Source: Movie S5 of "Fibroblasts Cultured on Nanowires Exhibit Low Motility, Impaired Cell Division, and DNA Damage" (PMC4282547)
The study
The authors culture L929 mouse fibroblasts on arrays of vertical gallium phosphide (GaP) nanowires of three lengths (short 1.5 µm, medium 3.8 µm, long 6.7 µm; randomly placed, about 1 per µm²) and on flat polystyrene or flat GaP controls, and compare how the cells behave.

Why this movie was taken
It is the long-nanowire (6.7 µm) member of a set with one overview movie per substrate. Cells were left to adhere for 24 h before filming. Imaging is label-free phase holographic microscopy (633 nm laser) at 37 °C, with images captured at 1 min intervals. There is one panel and no fluorescent marker: the colour bar at left gives thickness, from -2.05 µm (black) through grey and white to 10.85 µm (green, the top of the scale). So green is a thickness value, not a dye. The ruler above the image is marked to 534.3 µm. The printed clock runs from 0 to 1500 min. Individual nanowires are not labelled in the frames.

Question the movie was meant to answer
How do fibroblasts on this substrate behave over about a day, in position, shape, and number?

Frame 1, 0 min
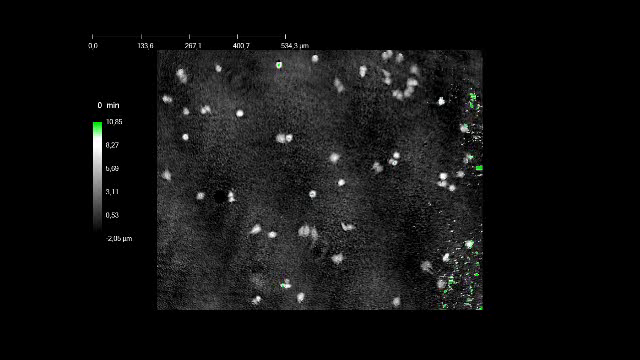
These are L929 mouse fibroblasts, a day after seeding, on a bed of upright 6.7 µm nanowires. On a flat surface, such cells normally bind adsorbed matrix proteins through integrins, build focal adhesions and push out actin-rich lamellipodia. Myosin contraction then pulls the body forward, and cells round up to divide, typically about once a day. Long, flexible wires could disturb each step: adhesions may be confined to wire tips and shafts, or wires may become engulfed and tether the cell. The movie tests whether cells here can still spread, travel and multiply.

At the start, roughly sixty cells are sparsely scattered, so crowding does not explain their shape. Most remain compact, about 20 µm across and several micrometres thick, with few tapered extensions and no broad, thin lamellae resolved. After 24 h this suggests poor spreading, although very thin edges could be lost in the background. A few especially thick, round cells, including one reaching the top of the thickness scale, could be mitotic, dying or weakly attached. Pairs and small clusters may be sisters from earlier divisions or cells that met; one frame cannot distinguish these, nor reveal motility. The speckle along one edge is probably phase-reconstruction noise, so thickness there is unreliable.

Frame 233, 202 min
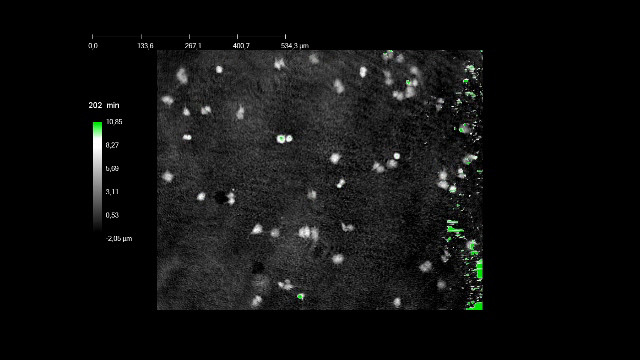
The fibroblasts stay almost fixed in place over these 3.4 h but still divide, with different outcomes. Nearly every cell away from the noisy edge remains within about a cell diameter of its starting point, with only small shape changes. That favours tethering, probably by adhesion to or engulfment of wires, over simple idleness, though the frames cannot show the contacts.

Several round cells left open at the start were mitotic. One near the upper border was already a doublet by 8 min and one in the upper left by 30 min; both are now adjacent pairs, as expected when an actomyosin ring pinches the cell. Two others stayed compact and very thick for over 2 h before becoming tight doublets near 150 and 190 min. In many flat cultures rounding lasts about an hour, so mitosis may sometimes be prolonged here. Two more gave no clear sisters. A cell left of the lower-centre cluster was two-lobed at about 79–122 min and is now one low body, and a very tall cell just below the field's centre split into two lobes at 116–137 min, then settled as one low, faintly notched body. Furrow regression or overlapping daughters would both fit. A cell in a pair and another near the lower border thickened from about 152 min, perhaps entering mitosis, though detachment or death remains possible.

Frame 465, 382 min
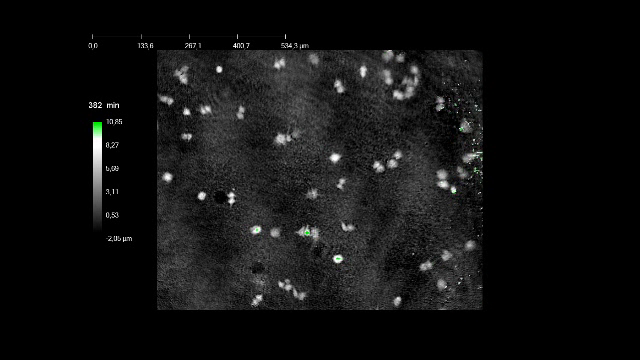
The fibroblasts keep rounding and cleaving while staying anchored, but several cells that become lobed draw together again. The cell near the lower border lost height by 231 min and is now a joined, two-lobed pair, consistent with division after a little over an hour of rounding. The two doublets formed before 202 min have flattened but remain side by side, as expected if daughters re-adhere to wires beside them instead of crawling apart.

Other furrows did not hold. In the pair above the centre, the larger cell became three-lobed at about 234–264 min, then was one broad body by 318, while its smaller partner stretched into a bead joined to a broad, low part. A cell beside a neighbour right of centre was lobed at 214–237 min and single by 253. One tapered cell rounded by 298 min, split into three or more lobes at 333–351 and is one tall body again. Failed cytokinesis would leave such cells with extra nuclei, but nuclei are not visible.

Another cell became tall between 351 and 382 min, probably as cortical actomyosin tension and swelling rounded it, and two cells in the upper-right colony rounded in turn. A small round cell in the upper field has barely changed for over six hours, suggesting arrest, death or failure to spread. A thin strand between two cells near the clearing edge may be a protrusion or a tether.

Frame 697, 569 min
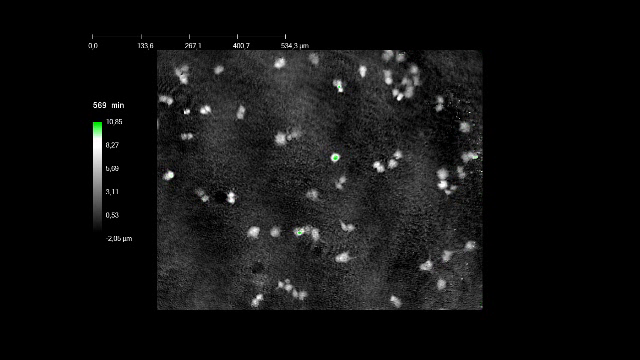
The fibroblasts keep entering division without travelling, but their division outcomes now diverge. The round cell left of the dark spot peaked in height near 467 min, became lobed by 497 and is now two lower, separate bodies, as expected when cytokinesis succeeds and the daughters re-adhere. By contrast, the very thick cell in the lower centre became three-lobed at 412 min, then drew together into one broad, tapered cell by 467 min. That suggests failed or multipolar cytokinesis, perhaps because wire contacts disturb furrowing, though strong blebbing could look similar and nuclei are not visible. The tall, rejoined cell to its left also flattened into a single, larger body. In the upper field, two touching neighbours rounded together from about 475 min and each has been lobed since about 524–538, with the outcome still open; such timing would suit sisters cycling in step. A cell at the left edge became tall by 518 min, lobed at 532 and is now lopsided.

The small round cell I thought arrested or dead became two-lobed from about 452 min, but by 569 its lobes have merged into one wider body. It was therefore probably cycling, and its furrow seems to have regressed. Thin protrusions lengthen from some cells, yet their bodies stay put, so extension occurs without effective translocation.

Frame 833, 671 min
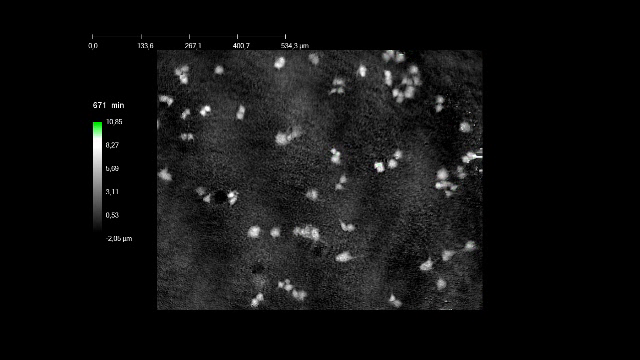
The anchored fibroblasts go through another round of divisions, and several outcomes resolve. The central cell stayed tall and round from 569 to about 602 min, as when tense cortical actomyosin holds a mitotic cell up. It became three-lobed by 608 min and is now an unequal cluster of a small upper part, a middle lobe and a larger body, lower than before but still about 8 µm tall. That fits uneven or multipolar cytokinesis, though blebbing remains possible.

In the upper field, the two neighbours that rounded together have flattened into four separate bodies since about 630 min, so both probably cleaved. In the right-hand cluster, a cell that was tallest around 602–635 min stretched sideways into a low doublet, probably another division; its shape is better evidence here than its height, given the edge noise. The left-edge cell, by contrast, flattened into one star-shaped body without a resolved sister.

One member of a central-right pair thickened by 617 min, peaked near 653 and has lost height and elongated by 671 min, with no clear sister yet. New bodies settle beside their parent's site, so proliferation builds local clusters without dispersal.

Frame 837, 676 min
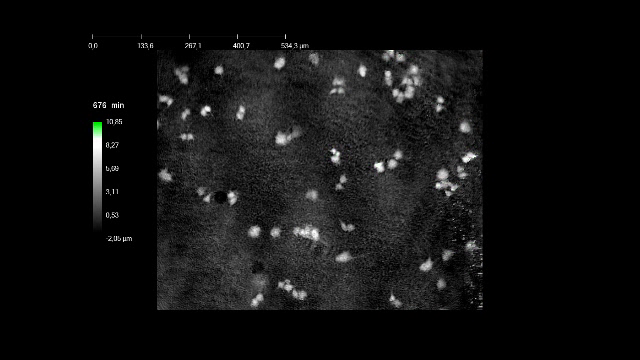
The fibroblasts hold position and shape over these 5 min, with no new rounding, cleavage or detachment. Such a short interval cannot test slow migration, but it does bear on the unequal cluster in the centre. Its small upper lobe, middle lobe and larger lower body keep the same arrangement. Mitotic or apoptotic blebs in other cells typically swell and retract within a minute or two as cortical actomyosin reseals the membrane, so lobes that persist unchanged fit an uneven or multipolar cleavage better than active blebbing. Two time points cannot exclude blebs that stalled or re-formed, and separate daughters are not proven.

Part of this cluster still stands about 8–9 µm tall, near the top of the thickness scale, so its cells have probably not yet re-spread. The increased speckle along the lower right edge is noise, so fading cells there should not be read as flattening.

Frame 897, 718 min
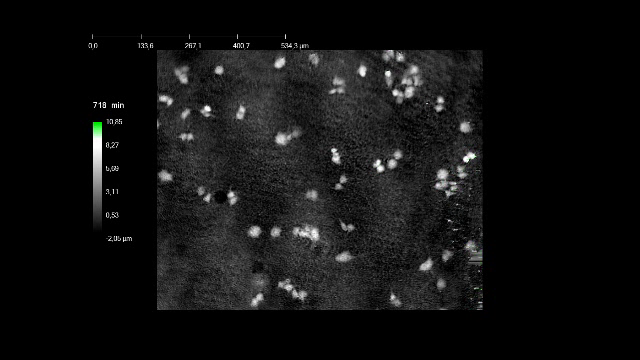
Division is again the main activity, while the fibroblasts stay anchored. In the group right of centre, the leftmost cell lost its first peak by 662 min as it became elongated and lobed, thickened again around 680–694 min, and from about 706 has been parting into a taller upper lobe and a smaller, lower one, as when an actomyosin ring constricts a mitotic cell. The lobes look unequal, so two equal daughters cannot be assumed. The tall, round body just below them is its older neighbour, not a product of this cleavage. Near the right border, two thick rounded bodies stand out more clearly, but they were already separate by about 575 min, so no new cleavage is shown there.

In the unequal central cluster, the middle lobe has blended into the lower body, leaving one small round part above. This weakens my multipolar reading and leaves uneven cleavage or a large, slow bleb. A compact cell in the upper left has also become lobed, outcome open.

The tapered cell below centre has a shorter tail but an unmoved body, so a protrusion has probably retracted without pulling the cell forward.

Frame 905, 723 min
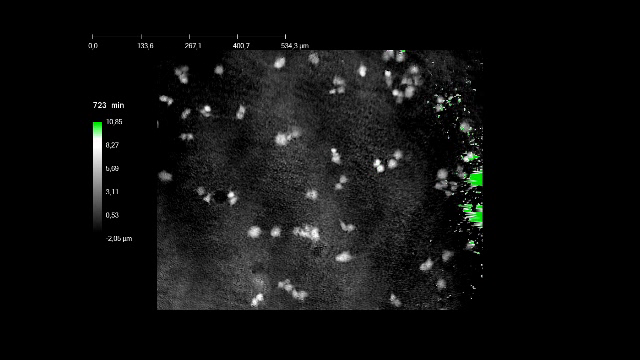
The fibroblasts neither move nor change shape clearly over these 5 min, and no new rounding or cleavage is evident. The useful observation is persistence. In the group right of centre, the cell that has been parting since about 706 min remains a taller upper lobe above a small, lower one, beside its round older neighbour. A furrow that holds without regressing favours completed ingression. The daughters are probably still joined by a midbody bridge, since abscission in cultured mammalian cells often takes an hour or more after furrowing, but a bridge is not resolved here. The upper daughter's height suggests that its re-spreading onto the wires has barely begun.

The small upper part of the unequal central cluster also persists, which again argues against rapid blebbing without proving a separate daughter.

Along the right border, the full-scale patches and the paler neighbouring cells reflect failed phase reconstruction and a shifted background, so they show neither swelling nor flattening.

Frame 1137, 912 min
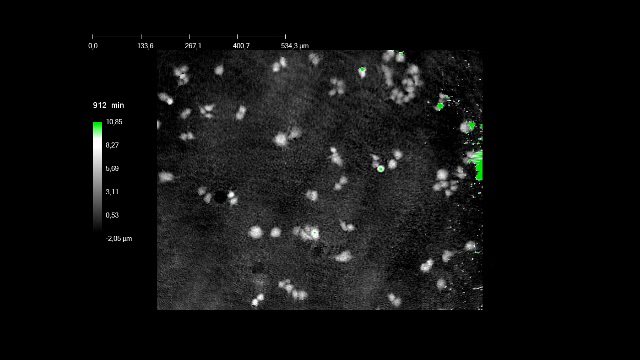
The anchored fibroblasts keep dividing, and siblings do not recover alike. In the group right of centre, the upper daughter of the recent cleavage lost height from about 765 min and now has a low body with a tapered process, as expected when integrin adhesion and actin protrusion resume after mitosis. Its sister has settled as a small, low body just below it. Their older round neighbour stayed compact and has risen above the thickness scale since about 900 min, so it is now a mitotic candidate in its own right.

Near the upper border, two touching cells, sisters from a division in the first minutes, both became tall by 810 min, turned rod-like and lobed at 834–847, and are two lower bodies again. They recovered, but extra daughters are not resolved. In the upper left, the lobed group peaked near 783 min, then flattened into several bodies, and the lowest cell of a nearby cluster rounded by 777 and has been replaced by two parts since about 819 min, probably a cleavage.

Another cell near the upper border became very tall by 881 min, and one in the lower-centre cluster has also rounded up; both are mitotic candidates. Everything stays within its original neighbourhood.

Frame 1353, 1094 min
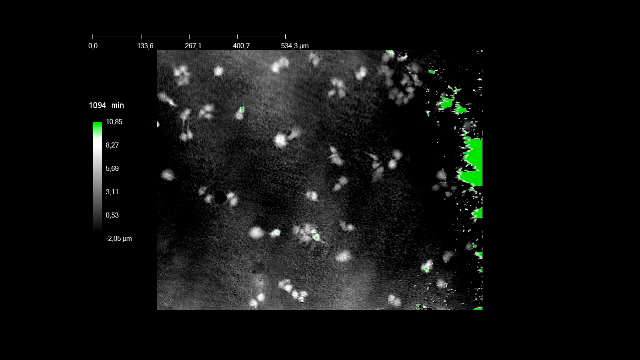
The anchored fibroblasts keep entering mitosis, but several lobed cells draw together again. In the group right of centre, the very tall neighbour became two-lobed at 921–938 min, was one body by about 956, and from about 992 min extended away from the others into a low, broad cell. Its furrow probably regressed, which would leave it binucleate, though overlapping daughters remain possible because nuclei are not visible. The isolated cell left of the lower-centre cluster rounded by 1038 min and has been a tight group of several lobes since about 1063, so it may be cleaving unevenly.

In the lower-centre cluster, the rounded cell stayed tall until about 1024 min, then became two stacked lobes by about 1066, probably as an actomyosin ring constricted it. One product now has a tapered process. Right of the dark spot, the upper of two old neighbours peaked near 1030 min and then lowered beside the other without a new sister. Near the upper border, the tall cell flattened without a clearly resolved sister, while a third body has appeared beside the two sisters there.

On the left, two thin strands have come to join neighbouring pairs across roughly 40 µm, while the bodies stay put. They are probably actin-based protrusions or tethers that cannot pull the cells free. Pale cells at the right border reflect background failure, not flattening.

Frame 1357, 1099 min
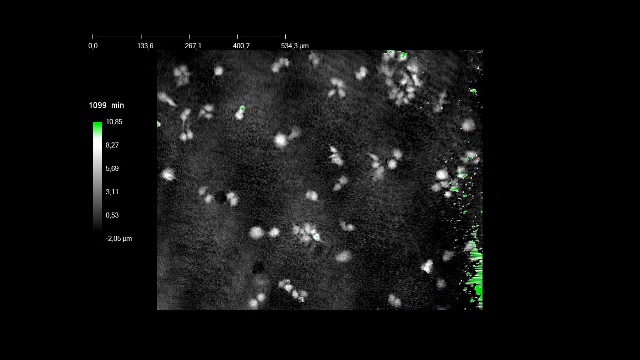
The fibroblasts stay anchored over these 5 min, and no new rounding, cleavage or detachment is clear. Cells near the right border have not recovered or multiplied. The phase background there has partly returned, so bodies that looked pale or absent now show normal height in the same places, which supports my reading that their fading was not flattening.

With the border clearer, the cells there are still compact and grouped, like those elsewhere. The crowded upper-right colony, with many bodies packed together, fits daughters accumulating beside their parents, although cells that settled there as a clump could contribute. A tall cell near the lower right is distinctly three-lobed, so uneven or multipolar cleavage is possible, but blebbing or touching neighbours are not excluded.

On the left, one of the two strands joining neighbouring pairs is harder to follow. It may have thinned or retracted, but it lies too close to background to call a break.

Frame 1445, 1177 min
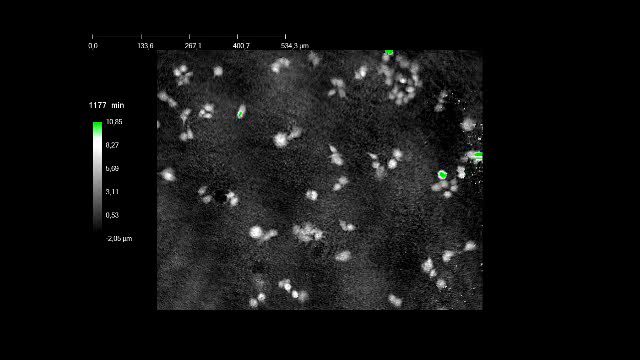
The anchored fibroblasts keep rounding, cleaving and re-spreading. Near the lower right, the three-lobed cell drew out to one side by about 1123 min, and from 1136 min a small body sat apart from the larger one. Since the parent body had looked two-lobed for hours, one member of a touching pair may have divided; uneven cytokinesis is the alternative. Blebs rarely stay out that long, though whether the small part holds a nucleus is unknown.

In the cluster near the right border, an already round cell rose above the thickness scale by 1159 min while its neighbours held their height. Mitotic rounding, driven by cortical tension and swelling, fits, but weak attachment is possible. Another cell inside the upper-right colony has also thickened.

Left of centre, two touching sisters took turns: the upper one, tall and narrow at 1099 min, lowered by about 1130, and the lower one rose above the scale from about 1168, so their joint outline now looks like one elongated body. Below centre, the smaller of two round neighbours lost its lobes by about 1120 min and stretched sideways as a single low body, which fits furrow regression followed by renewed adhesion and actin protrusion.

A thin strand now clearly links two cells near the lower right border, yet neither body is pulled along.

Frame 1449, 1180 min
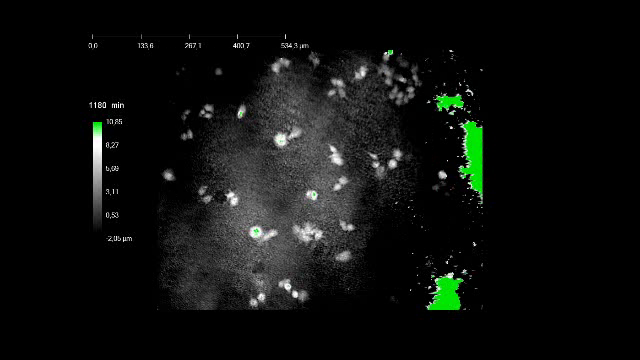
The fibroblasts show no resolvable biological change over these 3 min: wherever they can still be seen, they keep their positions, outlines and neighbours. The apparent loss of cells along the right side and upper left is a failure of the phase background, not death or detachment. Whole groups fade together, faster than adherent cells could flatten or release from the wires.

The same distortion raises the centre, so three separate round cells there cross the top of the thickness scale at once without changing outline. That should not be read as synchronous mitotic rounding.

Relative height still carries some information. In the cluster near the right border, the recently rounded cell stays clearly visible while its neighbours almost vanish. This supports a real height difference, as expected if cortical tension is holding it round, but does not separate mitosis from weak attachment. The strand between the lower-right cells and the uneven division there cannot be followed in this frame.

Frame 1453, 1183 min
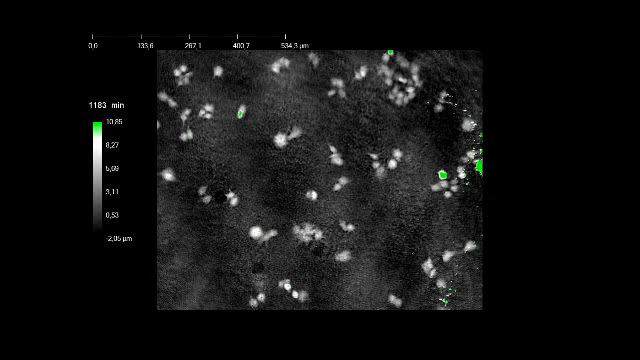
The fibroblasts are still anchored and alive where they were. As the phase background returns, the groups that seemed lost along the right side and upper left reappear in their earlier places with familiar outlines, confirming that they neither died nor detached. The three round central cells fall back below full scale together without changing shape, so their shared peak was not mitotic rounding.

Two cells remain better candidates for real rounding. In the cluster near the right border, the compact cell again exceeds the scale while its neighbours look ordinary, consistent with a cortex under actomyosin tension, though weak attachment remains possible. An oval cell in the upper left also stays at full scale in both frames, but no furrow is visible.

Near the lower right, the strand still links two unmoved cells, and the small product of the uneven division persists beside the larger body, further weakening a transient bleb. On the left, at least one connecting strand survives.

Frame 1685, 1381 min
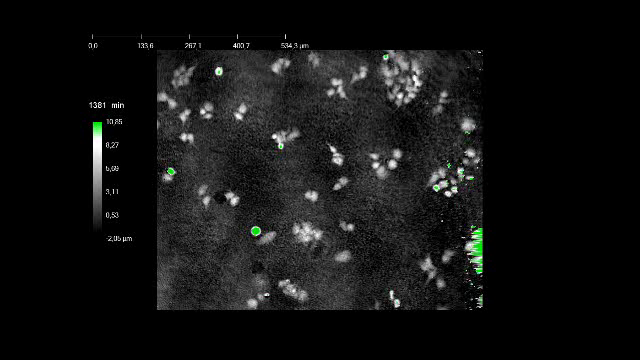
The anchored fibroblasts keep entering division late in the day, with uneven outcomes. The oval upper-left candidate lost height by 1247 min and lies beside the same neighbour as before, so rounding is shown but cleavage is not. The round cell near the right border became irregularly elongated at 1186–1199 min, flattened by 1222 and extended a tapered process; since about 1340 a second body lies beside it, probably a sister hidden at first by overlap.

The large central cell, whose lobes rejoined after 264 min, rounded above scale by 1285 min into a bigger sphere than before, then pulled into three or more unequal lobes from 1335. Two small, tall parts remain beside a lower body. Multipolar cleavage of a cell made polyploid by that earlier failure fits well, though blebbing or death is not excluded.

Near the lower border, a cell that peaked near 1319 min is now two small, separate bodies, a clear division. On the left, a cell became tall by 1338 and is now a doublet of unequal height. Below centre, the larger round neighbour drew into a compact sphere, and an upper-left cell also rounded; cortical tension on mitotic entry probably drives both.

The left strands are no longer resolved, so they may have retracted; noise hides the lower-right one. Bodies remain in their original neighbourhoods.

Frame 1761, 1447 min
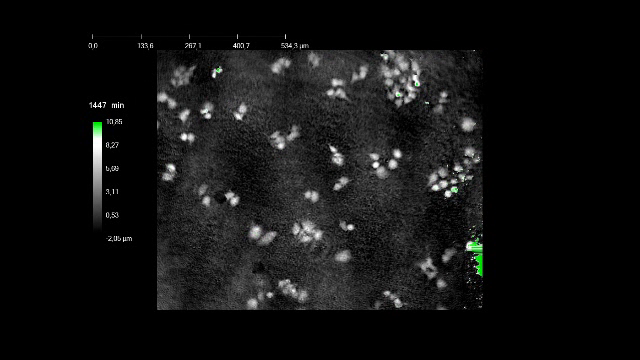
The anchored fibroblasts finish several mitoses, and the clearest one appears to abort. The large sphere below centre became irregularly lobed by 1400 min, drew back into a rounder body with a side lobe by 1418, and was one lower, broader cell by 1432. Its furrow probably regressed after anaphase, although blebbing followed by mitotic exit could look similar and nuclei are not visible. This same cell had already become lobed at 333–351 min and rejoined, and its sphere this time was about 28 µm across against 22 µm then, so it has probably grown through a second round without dividing.

The round upper-left cell instead held its shape until about 1418 min, then elongated and is now a small, unequal doublet, consistent with cleavage in progress. It too had been two-lobed earlier, around 452–538 min, without leaving a sister. The left doublet lost height by 1432 as its parts settled side by side. In the central cluster, the small tall parts also lowered beside the larger body, which favours re-adhesion over death.

Two cells in the upper-right colony have thickened, perhaps entering mitosis. Near the lower right, neighbouring cells now enclose a small gap through short processes, without travelling.

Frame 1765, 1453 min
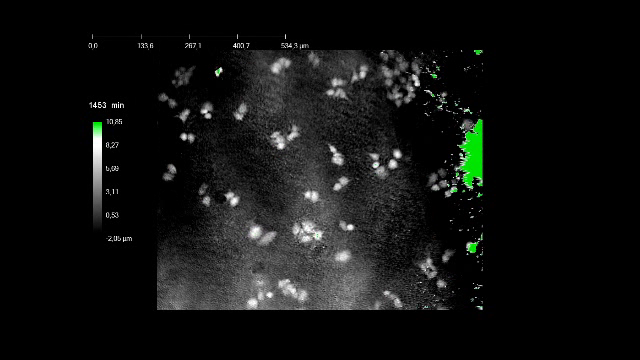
The fibroblasts stay anchored over these 6 min, with no clear new rounding, cleavage or detachment. Much of the cluster near the right border and parts of the upper-right colony fade together because the phase background has failed there again, so this is not cell loss. One cell in the lower-centre cluster reaches full scale where the background has risen, without changing outline, so it is not good evidence of mitotic entry. The compact round cell in the group right of centre also touches full scale; it had already been gaining height before this frame, so part of its rise is probably real.

The small upper-left doublet is the exception worth watching. It still reaches full scale although its neighbours have dimmed, so it is truly tall, but its parts now look like one compact, elongated body. The lobes may have drawn together, or the lower one may have faded, so my reading of cleavage in progress is less secure.

Below centre, the cell whose furrow probably regressed remains a single body, consistent with failed cytokinesis. Near the lower right, the cells still enclose their gap.

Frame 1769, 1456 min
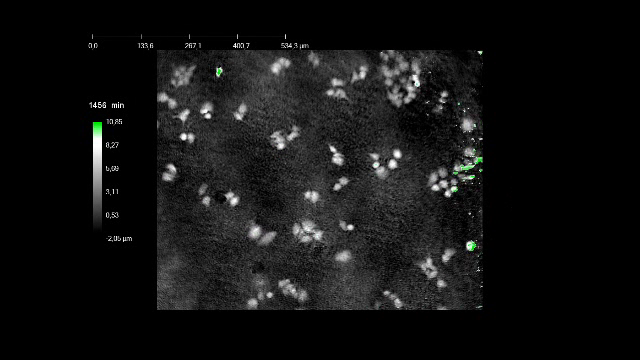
The fibroblasts show no new rounding, cleavage or detachment over these 3 min. As the phase background recovers, the cluster near the right border and the upper-right colony reappear in the same places, confirming that those cells neither died nor let go of the wires. The lower-centre cell falls back below full scale without changing outline, so its peak was not mitotic rounding.

The round cell in the group right of centre still touches full scale with the background restored, so it is probably truly tall, whether from mitotic cortical tension or weak attachment. A compact sphere near the lower right border is also very tall, but edge noise makes its height unreliable.

The upper-left doublet remains one compact, uneven body even though its neighbours have regained their brightness. That makes fading of a separate lobe less likely, but cannot distinguish tightly apposed daughters from a regressing furrow. Below centre, the cell with suspected failed cytokinesis remains single.

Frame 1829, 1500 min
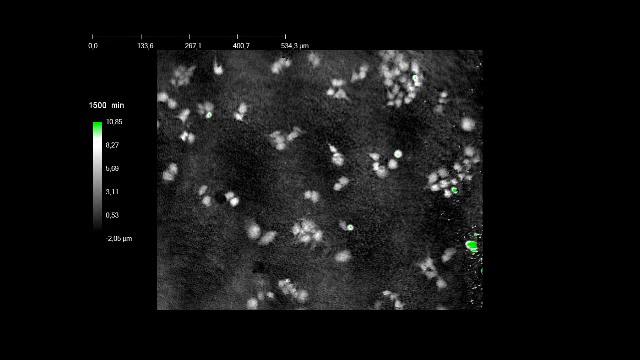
The anchored fibroblasts are still dividing and re-spreading as the day ends. The compact upper-left body lost height by 1491 min and is now one lower cell with a thin process, as when cortical tension relaxes and adhesion resumes. No sister is resolved, so my earlier reading of cleavage there is not supported; furrow regression fits better, and would be this cell's second. By contrast, the left of two touching round cells farther down the left side became lobed by about 1471 min and remains subdivided, probably a cleavage.

In the group right of centre, the tall cell elongated by 1465 min and is now two stacked lobes, probably cleaving, while a neighbouring sphere rose gradually from about 1479 min. A small round cell below centre also rose without a comparable lift in its neighbour. Both could be entering mitosis, though weak attachment is possible. The right-border sphere is too distorted to interpret.

Over 25 h, roughly sixty cells became about twice as many compact bodies, mostly in local clusters. In this movie, fibroblasts on long wires barely spread or travel but still proliferate, with repeated signs of failed or multipolar division.

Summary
L929 fibroblasts adhere through integrins and use actomyosin to spread, crawl, round up and cleave. On these long wires the cells kept dividing but barely travelled. At 0 min roughly sixty compact cells lay scattered, already poorly spread after a day of adhesion. From the first minutes, round, tall cells repeatedly became lobed and then lowered into adjacent bodies, as expected when a contractile ring cleaves a mitotic cell and its daughters re-adhere. Some divisions were clean: doublets near the upper border (8 min) and in the upper left (30 min), and two separate bodies left of the dark spot by 569 min. Many were not. At least six cells became lobed and then single, among them a tapered cell left of the lower centre (333–409 min), a broad cell in the lower centre (412–467) and a cell right of centre (921–956). Two of these cells later rounded as larger spheres: one pulled into three or more lobes from 1335 min, and another lobed at 1400 and rejoined by 1432. Thin processes extended without carrying bodies along, and daughters built clusters beside their parents' sites. Adhesion to wires, or their engulfment, probably anchors the cells, but the contacts were not visible.

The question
Largely answered. For position, net migration is very small: trackable cells moved a median of about 4 µm in the first 5 h, against about 8 µm on medium wires in slightly less time, roughly 20 µm on polystyrene and 90 µm or more on flat GaP. For shape, most cells remain compact, with occasional tapered processes and rounding; very thin lamellae could be missed. For number, bodies rise about 1.5- to 2-fold in 25 h, most obviously in the upper-right colony, while both flat surfaces show about a threefold rise. Overlap and phase failure near the right border prevent exact counts. One movie per surface, with different starting densities, cannot establish cause, but related work found that about one wire per µm² immobilises L929 cells and produces clusters of daughters, and that motility and proliferation fall as wires lengthen (PMC4686997).

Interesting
First, failed division seems to carry over. The large cell above centre rejoined after becoming lobed at 234–264 min and split into at least three parts at 1335 min; the cell left of the lower centre rejoined at both 351–409 and 1400–1432 min. Their second mitotic spheres held about 1.5 times the integrated thickness of the first or more, as expected for polyploid cells. Cells that cleaved cleanly were mostly smaller spheres. Multipolar division of tetraploid cells is known in mouse 3T3 fibroblasts (PMC3208627), and asbestos fibres caught in the intercellular bridge accompany cytokinesis regression (PMC4891019), so wires crossing the furrow are a plausible guess. Confidence in lobing and rejoining is good, in ploidy moderate, since blebbing and overlap can look similar. Labelled histone, tubulin and membrane on wires and flat GaP would test it.

Second, proliferation is uneven. The upper-right colony multiplied, whereas the broad cell in the lower centre never gained a neighbour after its lobes rejoined by 467 min. It may be arrested with extra nuclei, or founders may differ in wire contact. The difference is fairly certain, its cause unknown. FUCCI reporters, DNA content and lineage tracking, followed by electron microscopy of the same cells, would help.

Third, thin strands joined neighbouring pairs on the left from about 960 min and were unresolved by 1381. They could be protrusions, retraction fibres or membrane bridges. Their presence is likely, their identity uncertain. Actin and membrane labels, dye transfer and laser cutting could test continuity and tension.

